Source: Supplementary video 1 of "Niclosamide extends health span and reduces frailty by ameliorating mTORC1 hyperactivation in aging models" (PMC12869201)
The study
The authors test compounds from a library of autophagy regulators, including niclosamide, for effects on ageing in the nematode Caenorhabditis elegans and in mice.

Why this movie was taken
It belongs to the compound screen in worms. Strain TJ1060, which loses reproductive capacity when cultured above 25 °C, was used. About 20 synchronized L1 worms were placed in each well of a 96-well plate holding nematode growth medium, concentrated OP50 E. coli as food and a test compound at 50 µM, and kept at 25 °C to age. On day 10 of adulthood M9 buffer was dispensed and swimming was recorded. By its caption this is the niclosamide well; a separate vehicle video (Supplementary video 2) is the comparison. The view shows one whole well in the centre and parts of its neighbours; faint well labels are moulded in the plate. The contents of the neighbouring wells are not stated. No fluorescent marker is described. Frame interval, playback speed and scale are not given, and there is no printed clock or scale bar.

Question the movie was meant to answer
How do aged worms kept with niclosamide move when placed in liquid, for comparison with vehicle-treated worms?

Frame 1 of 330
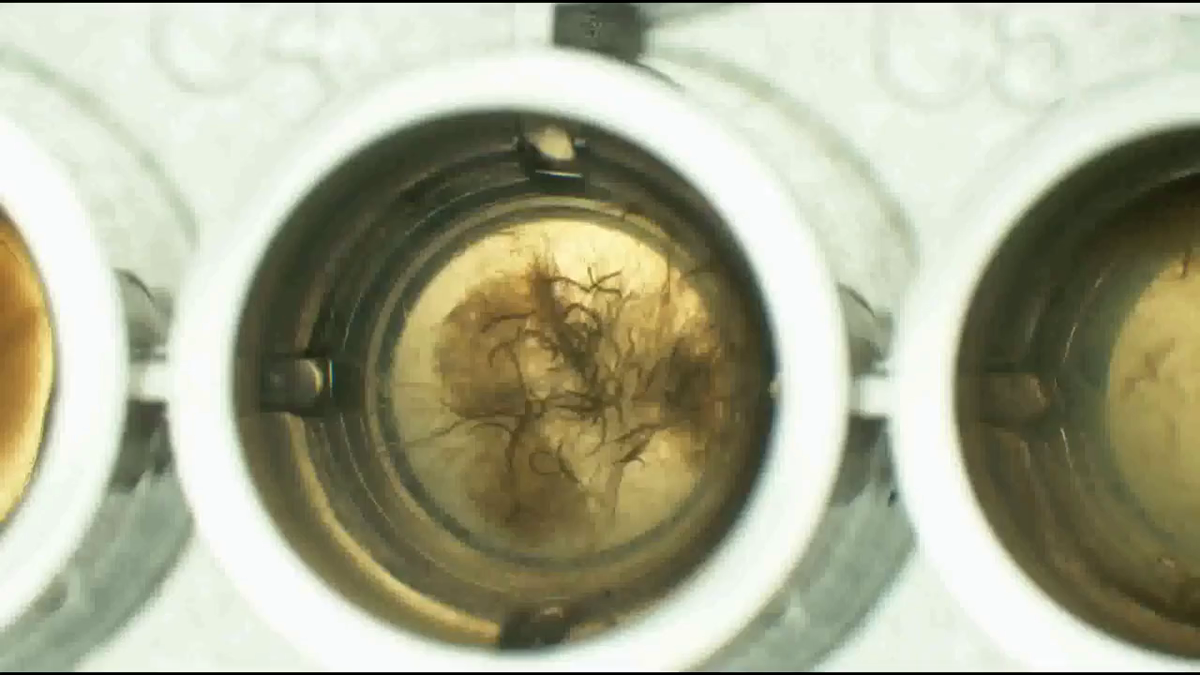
The system is a small population of *C. elegans* on day 10 of adulthood, an age at which movement is normally declining. A worm swims by alternately contracting its dorsal and ventral body-wall muscles. Cholinergic motor neurons excite one side while GABAergic neurons relax the other, so in liquid the body flexes into alternating C-shapes, usually faster than the waves of crawling. Each bend needs intact synapses, sarcomeres and mitochondrial ATP, all of which are known to deteriorate with age, so swimming reads out neuromuscular health. Culture at 25 °C leaves TJ1060 without viable offspring, so the worms filmed should be the original cohort. In other work niclosamide uncouples mitochondria and inhibits mTORC1 signalling, which promotes autophagy; the test is whether worms kept with it still move well.

At this moment many slender adults lie in the well, most densely in a tangle near its centre. Several hold deep arcs and one is curled almost into a ring, while others are nearly straight. Such varied postures fit worms caught mid-bend, but a still cannot separate active bending from a fixed posture. The cloudy, dark patches around them are probably leftover OP50 and debris stirred up by the buffer.

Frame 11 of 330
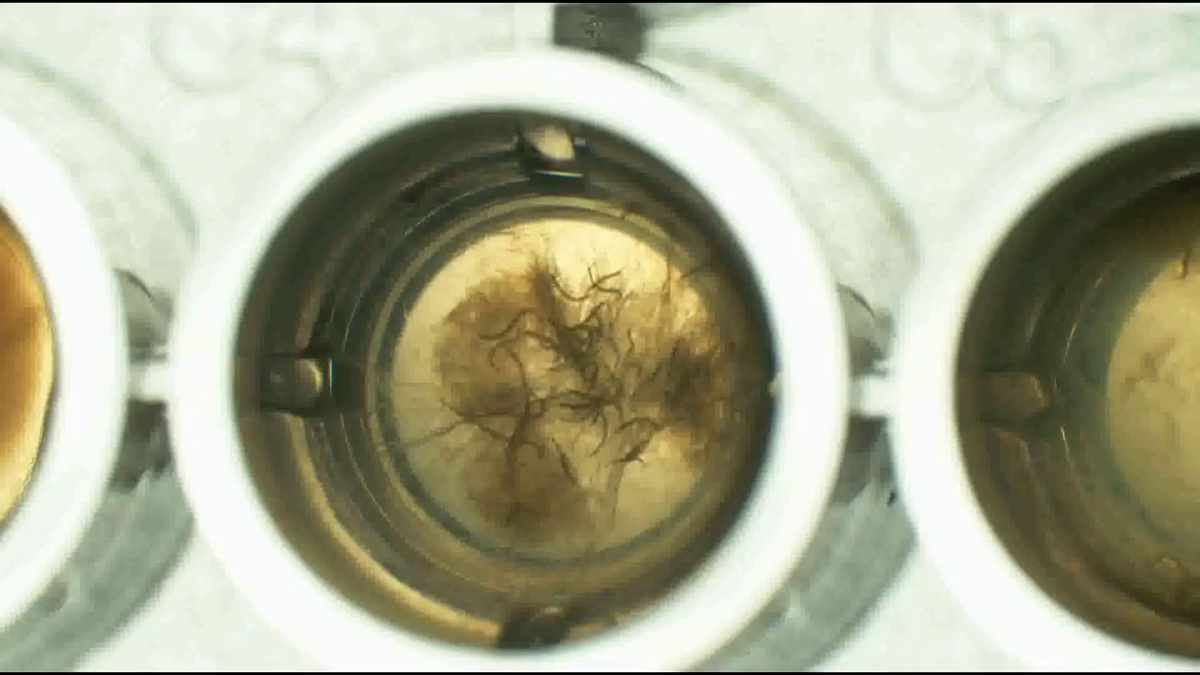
At least some of these day-10 worms are actively bending, so their motor circuit and body-wall muscle still work. At the upper edge of the tangle, one worm goes from an arch to a sagging U, reversing its curvature. This is what happens when contraction switches from one side of the body to the other as the opposing muscle relaxes. A neighbour at the tangle's left margin changes from a shallow curve to a more sinuous shape, and one to the lower right becomes more arched.

The ring-shaped worm over the lower food patch uncurls: the ring opens on one side and leaves a short, open curve within a few frames. Its ring was therefore a deep bend that it could release, not a fixed posture, although the food makes it faint. The cloudy food patches keep their outlines while these bodies reshape, which argues against drift in the buffer as the main cause. Several other worms scarcely change and could be resting, trapped or weak. Without a time scale or the vehicle comparison, this shows retained movement, not a niclosamide benefit.

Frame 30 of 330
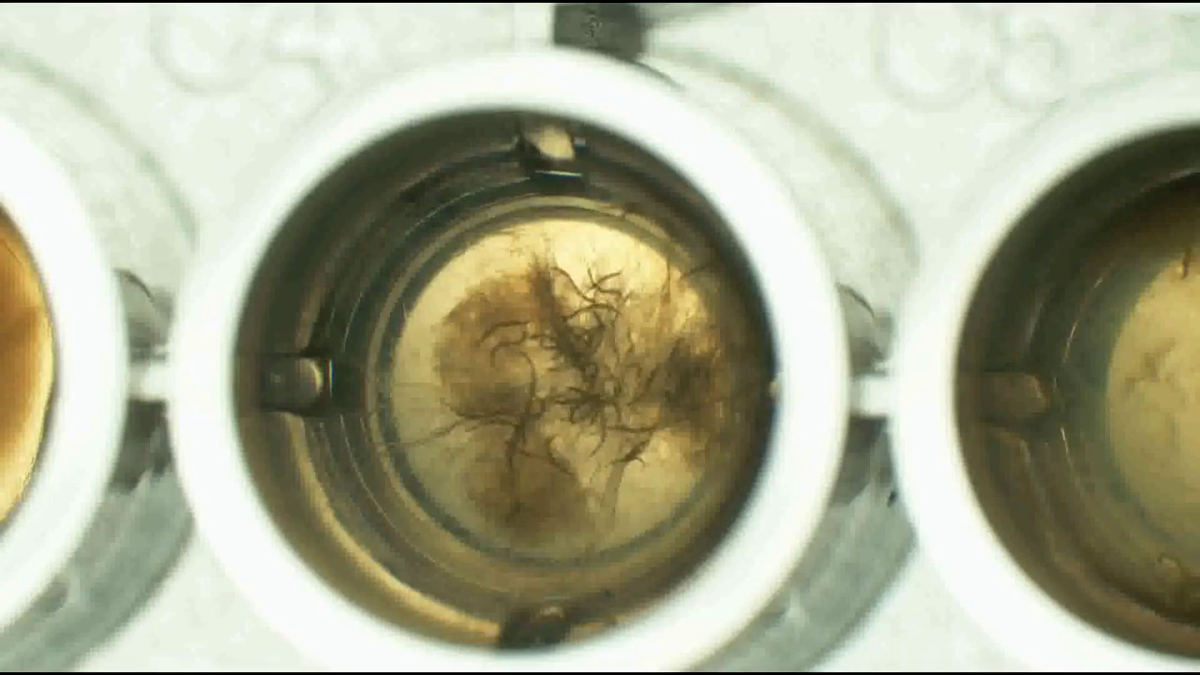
Some of these aged worms are bending repeatedly rather than giving a single twitch. The worm followed at the tangle's upper edge first holds its sagging U, flips back to an arch, then ends in a downward-sloping curve. If it is the same animal, since several bodies cross there, contraction has passed from one side to the other more than once, as expected when the motor circuit keeps alternating excitation and relaxation. The left-margin neighbour also flattens and then arches again, while worms lower in the tangle go from nearly parallel to splayed like a star.

These bodies reshape without travelling far. Thrashing normally moves *C. elegans* little, and entanglement or sticky food probably restrains them further, so bending is a better measure here than distance. The long hooked worm beside the tangle barely changes, so activity differs between individuals, as is common in ageing cohorts. Without a time scale, bend rate cannot be judged.

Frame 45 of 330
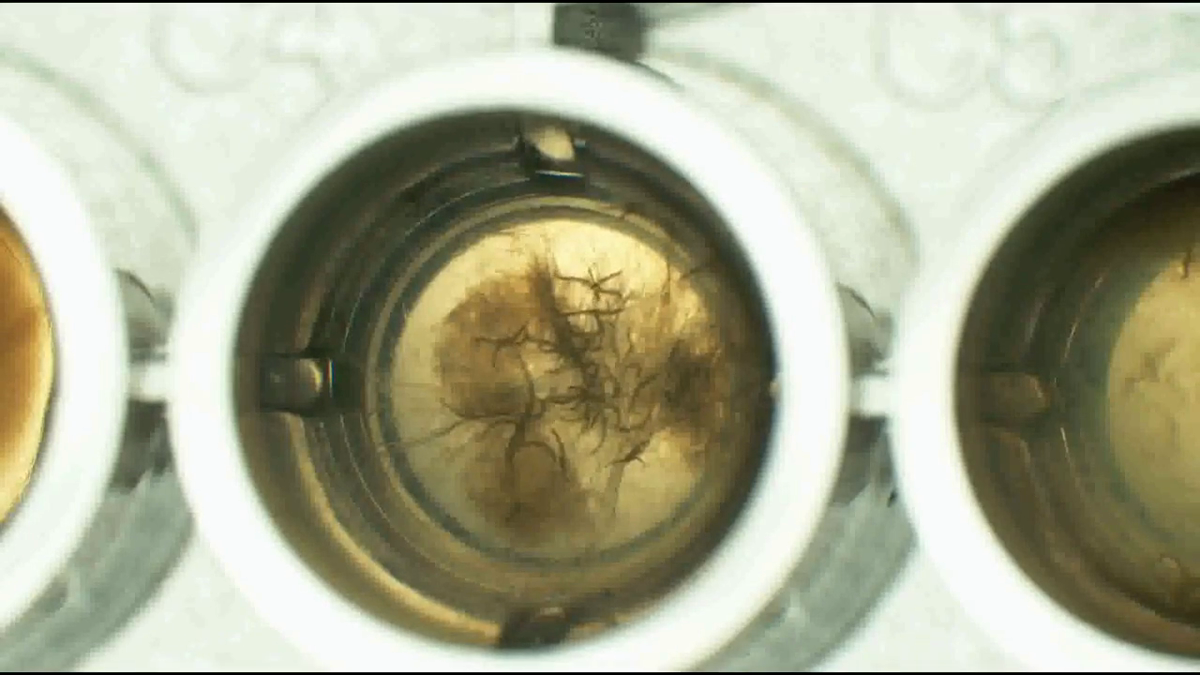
More of the aged worms are now flexing, and some make deep whole-body bends. Below the tangle, a worm that was nearly straight rounds into a broad arch over the lower food patch and keeps it to the end of the interval, while its neighbour curves into a separate arc. An arch this long suggests that muscle along much of one side shortens together. In other work, stretch-sensitive motor neurons help couple neighbouring body segments in this way; the movie cannot show that here.

At the upper edge, the sloping worm sags into a shallow U and the one beneath it straightens, while the left-margin worm loses its arch and becomes kinked. These changes differ between animals while the food patches stay put, which favours self-driven bending over buffer flow, although entangled worms may also push one another. The long hooked worm remains almost still. One held arch could be a slow bend or a pause, so bending vigour remains unresolved.

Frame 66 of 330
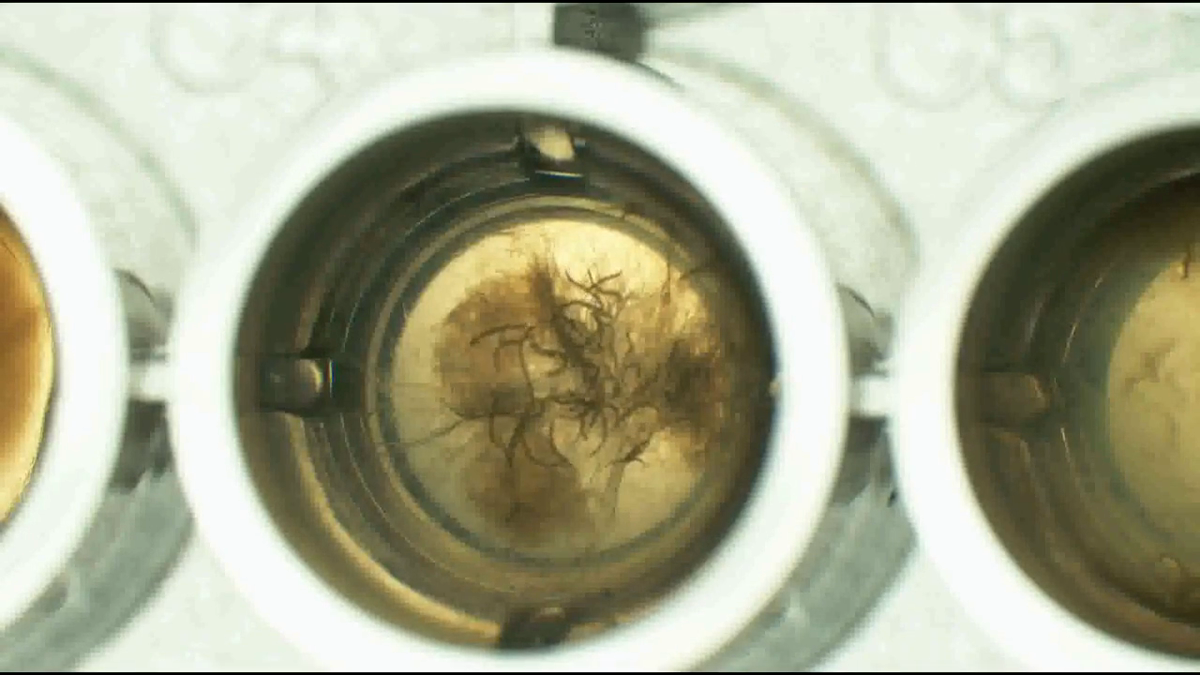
Bending in these aged worms now includes what looks like a complete reversal of a deep whole-body curve. The broad arch over the lower food patch narrows, passes through a sinuous S and opens into a sagging curve by the end of the interval. The S suggests that one end switches bending direction before the other, as when contraction on opposite sides passes along the body rather than flipping everywhere at once. This makes the arch noted earlier more likely a slow bend or brief pause than a fixed posture, although a neighbour crosses there and identities could be confused.

At the tangle's upper edge, the straightened worm rounds into an arch while those above it change from star-like crossing to deep arcs. The left-margin worm loses its kink early, then holds a smooth, shallow arch. The hooked worm stays nearly still, so vigour remains uneven. Niclosamide's contribution cannot be judged without vehicle.

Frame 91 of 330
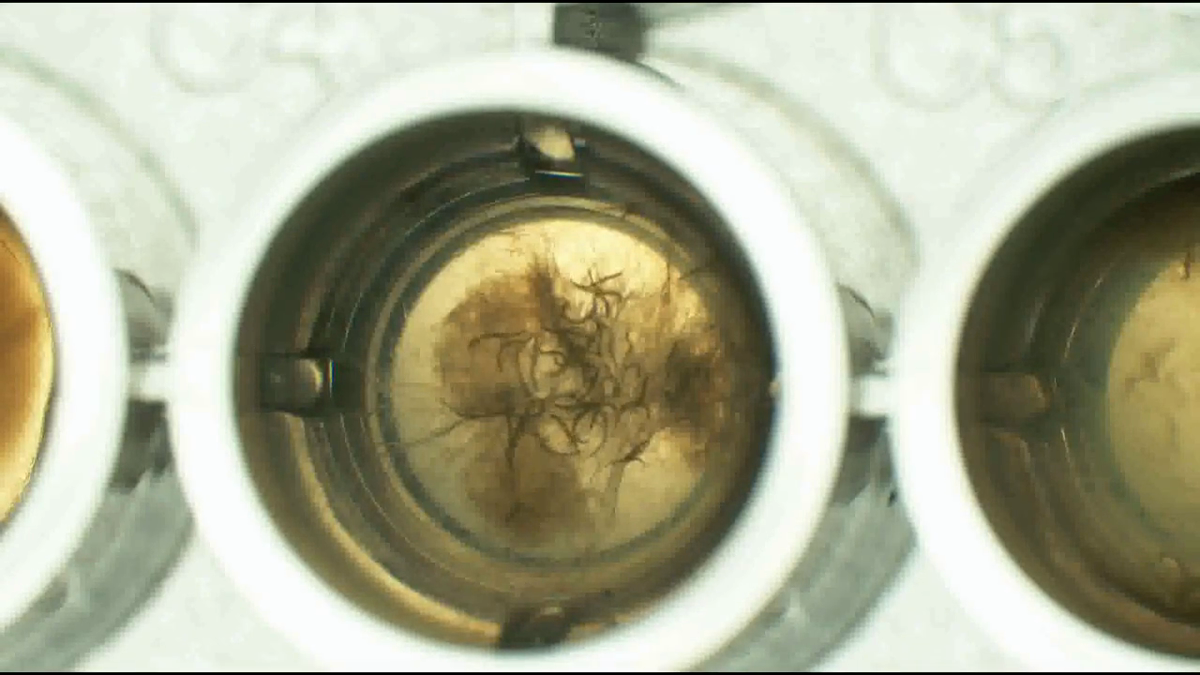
The aged worms keep bending, and some now flex deeply enough to bring their ends close together. Within the tangle, a body near the long hooked worm curls into a near-ring, then opens into a tight hook, so the extreme curl is transient here. Strong shortening along one side followed by partial relaxation would produce this, although overlapping bodies could exaggerate the closure.

Over the lower food patch, the sagging worm completes a full swim cycle: it straightens, rounds into an arch on the opposite side midway through the interval, then flattens and curves into a deep bowl again, nearly enclosing a space with its neighbour. If identity holds across the crossing, contraction has passed to the opposing muscles and back. The upper cluster also changes from splayed to forked and back, consistent with repeated activity.

The hooked worm now appears more bowed, so it may not be inert, but neighbours could have pushed it. The food patches remain largely in place, still favouring muscle-driven bending over flow.

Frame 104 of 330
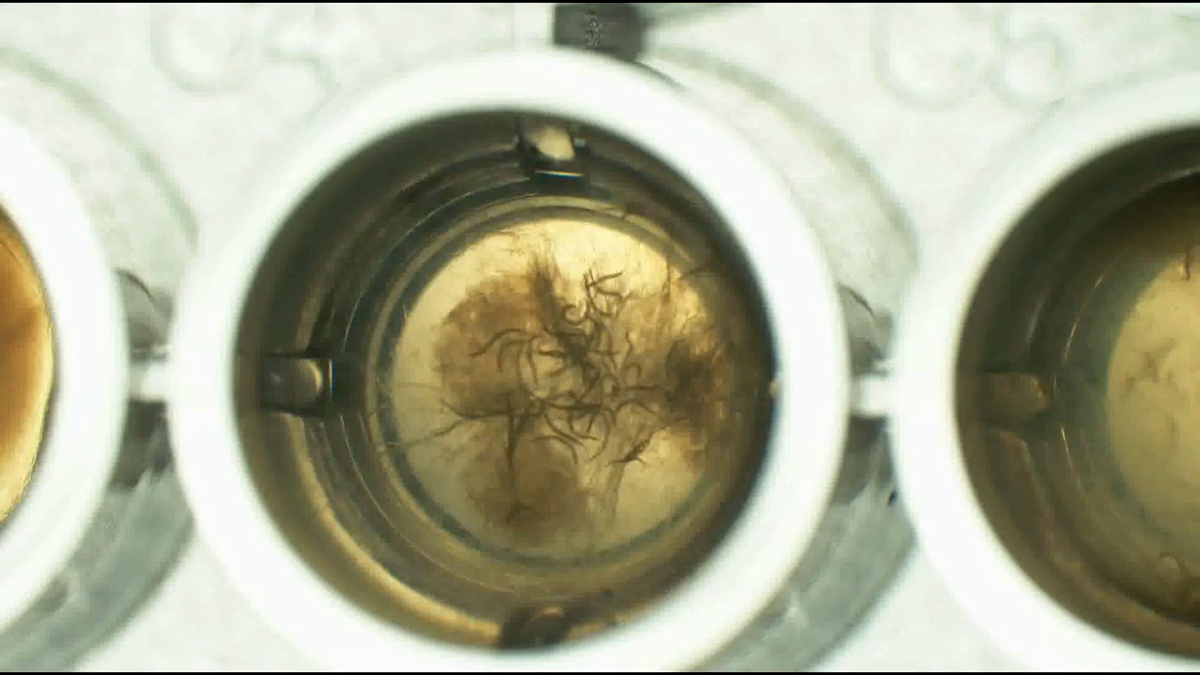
The aged worms are still alternating their bends, and the worm over the lower food patch makes another reversal. Its deep bowl first tightens until it and its neighbour nearly enclose a ring. It then straightens through a diagonal posture and rounds into an arch on the opposite side. If this is the animal that arched earlier, its muscles have now gone from arch to bowl and back twice, and this arch comes about 23 frames after the last one, which supports a slow, repeating swim cycle over a single twitch. The two bodies cross here, so identity remains uncertain.

Just below the upper cluster, another worm curls from a shallow sag into a tight hook, while the left-margin worm's shallow curve deepens into an arch. These bends develop side by side without a shared direction, as expected if each animal's own motor circuit drives them. The long hooked worm keeps nearly the same bow, so its slight change earlier still cannot be called active swimming.

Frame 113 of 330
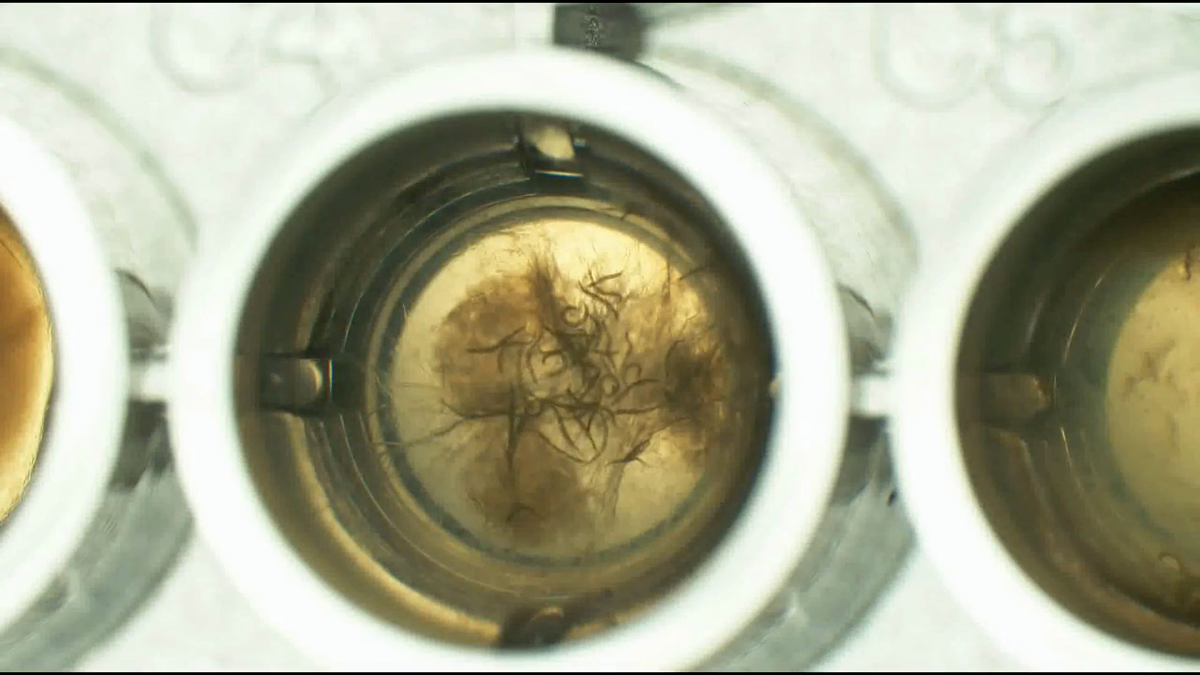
The aged worms keep switching their bends, and the lower pair again gives the clearest evidence. The worm that had just arched over the lower food patch loses that curve, passes through a nearly straight, slanting posture and then sags into a deep bowl beneath its neighbour, so the two bodies enclose a space again. If identity holds across the crossing, this bowl follows the last by a little over 20 frames, close to the spacing of its arches, and strengthens the case for a repeating cycle, with excitation again passing to the opposite muscles.

The left-margin worm's arch also relaxes, first flattening and then dipping slightly at its outer end, while the upper cluster changes from splayed to more nearly parallel arcs. The worm just below that cluster instead holds its tight hook, so it may be pausing or bending more slowly than its neighbours. The long hooked worm remains bowed, although a body within its curve bends into a small hook. This contrast still points to uneven motor activity among individuals.

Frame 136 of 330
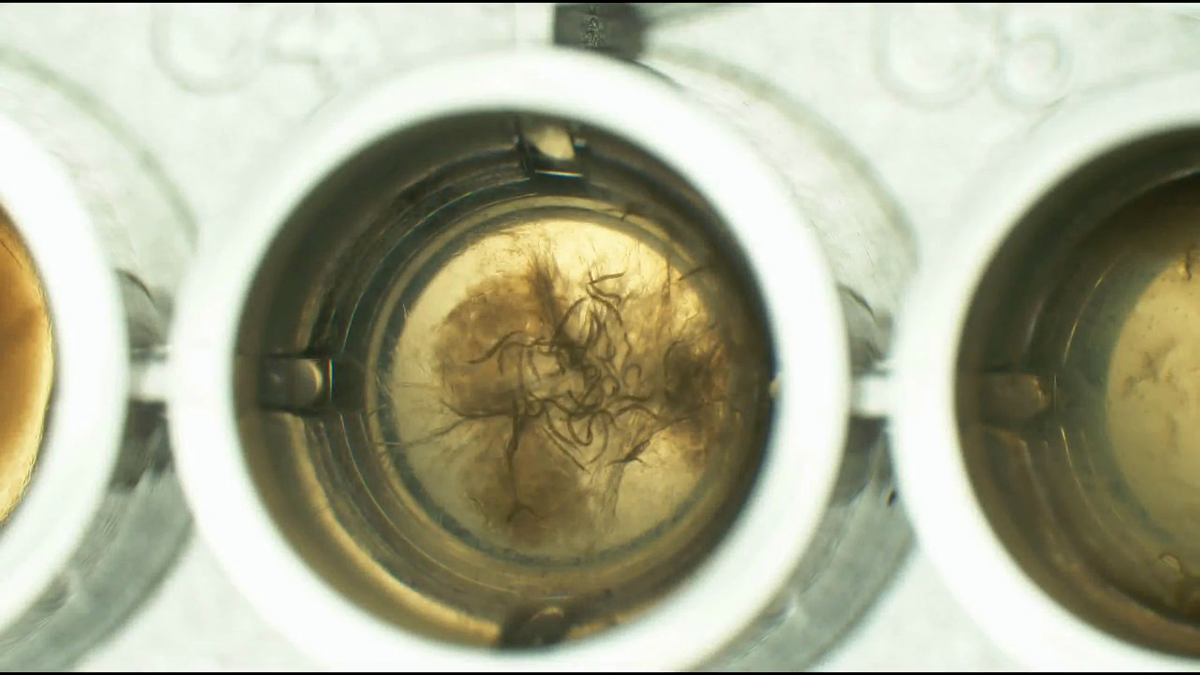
The bending now looks rhythmic as well as repeated. The worm over the lower food patch sharpens its bowl, flips into a downward-curving arch, then straightens along a slant and holds it, while its neighbour forms a deep U. If identity holds across the crossing, its last two arch-to-arch cycles each took roughly 23 frames. Such similar spacing suggests that an oscillating motor circuit still drives this aged body. Each image is held for about two frames, so timings are good to only a few frames and cannot be converted to bends per second.

The tight hook below the upper cluster opens, and bodies there extend into long, opposing arcs around a spindle-shaped space. This favours the earlier reading of a pause over a fixed posture, although overlap hides which arc belongs to that worm. The left-margin worm arches again, then becomes an S as its outer end bends the opposite way, consistent with a bend travelling along its body. The food patches stay in place, so flow remains an unlikely cause.

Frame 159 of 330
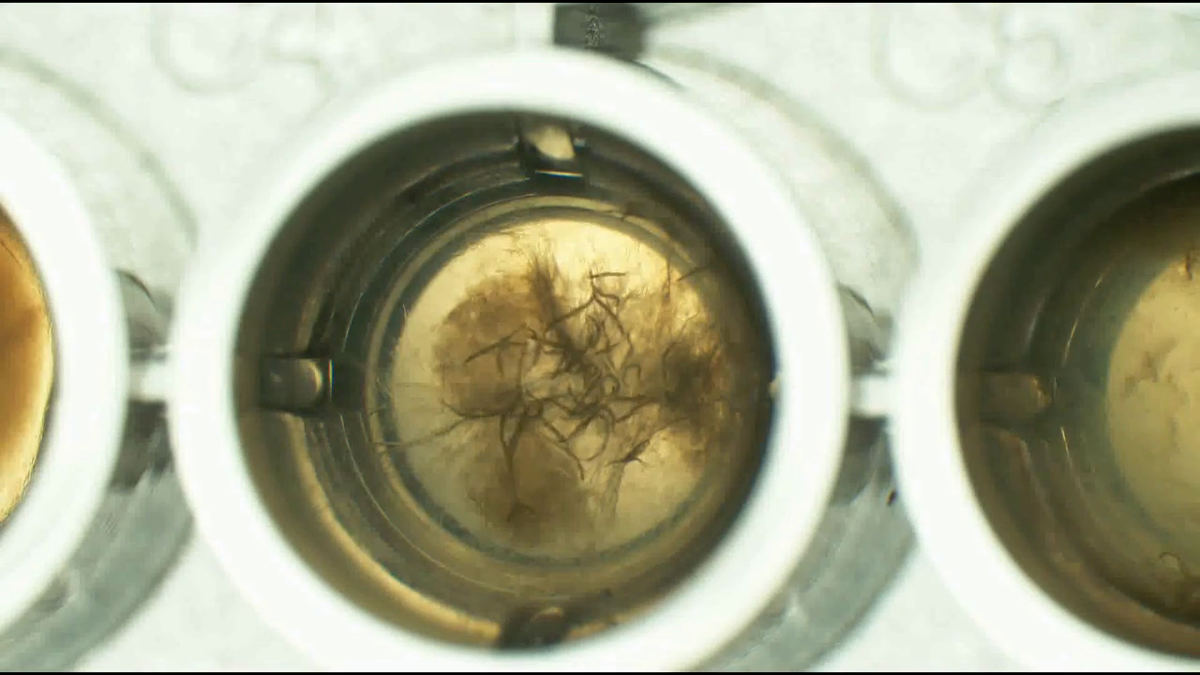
The aged worms go on alternating between strong shortening and release, now most clearly in the upper cluster. The opposing arcs around the spindle-shaped space round up into a nearly closed hoop, which persists for several frames. It then opens quickly into long, almost straight bodies that meet in a tent shape. A held bend followed by fast release would fit one side's muscles staying contracted before excitation passes to the other side. A body slipping free of its entangled neighbours could also look like this.

Over the lower food patch, the slender worm holds its slant, then arches again, flattens and makes a second, weaker arch by the end, while its neighbour's deep U opens. The stronger arch comes a little over 20 frames after the previous one, so the rhythm holds, but no opposite sag comes between these last arches. A bend can apparently be renewed before the other side takes over. Below the tangle's left side, what looked like one thick limb opens around a narrow gap, so at least two worms lie together there. The left-margin worm loses its S and settles into a nearly straight slant, so it may be pausing. The food patches again barely shift.

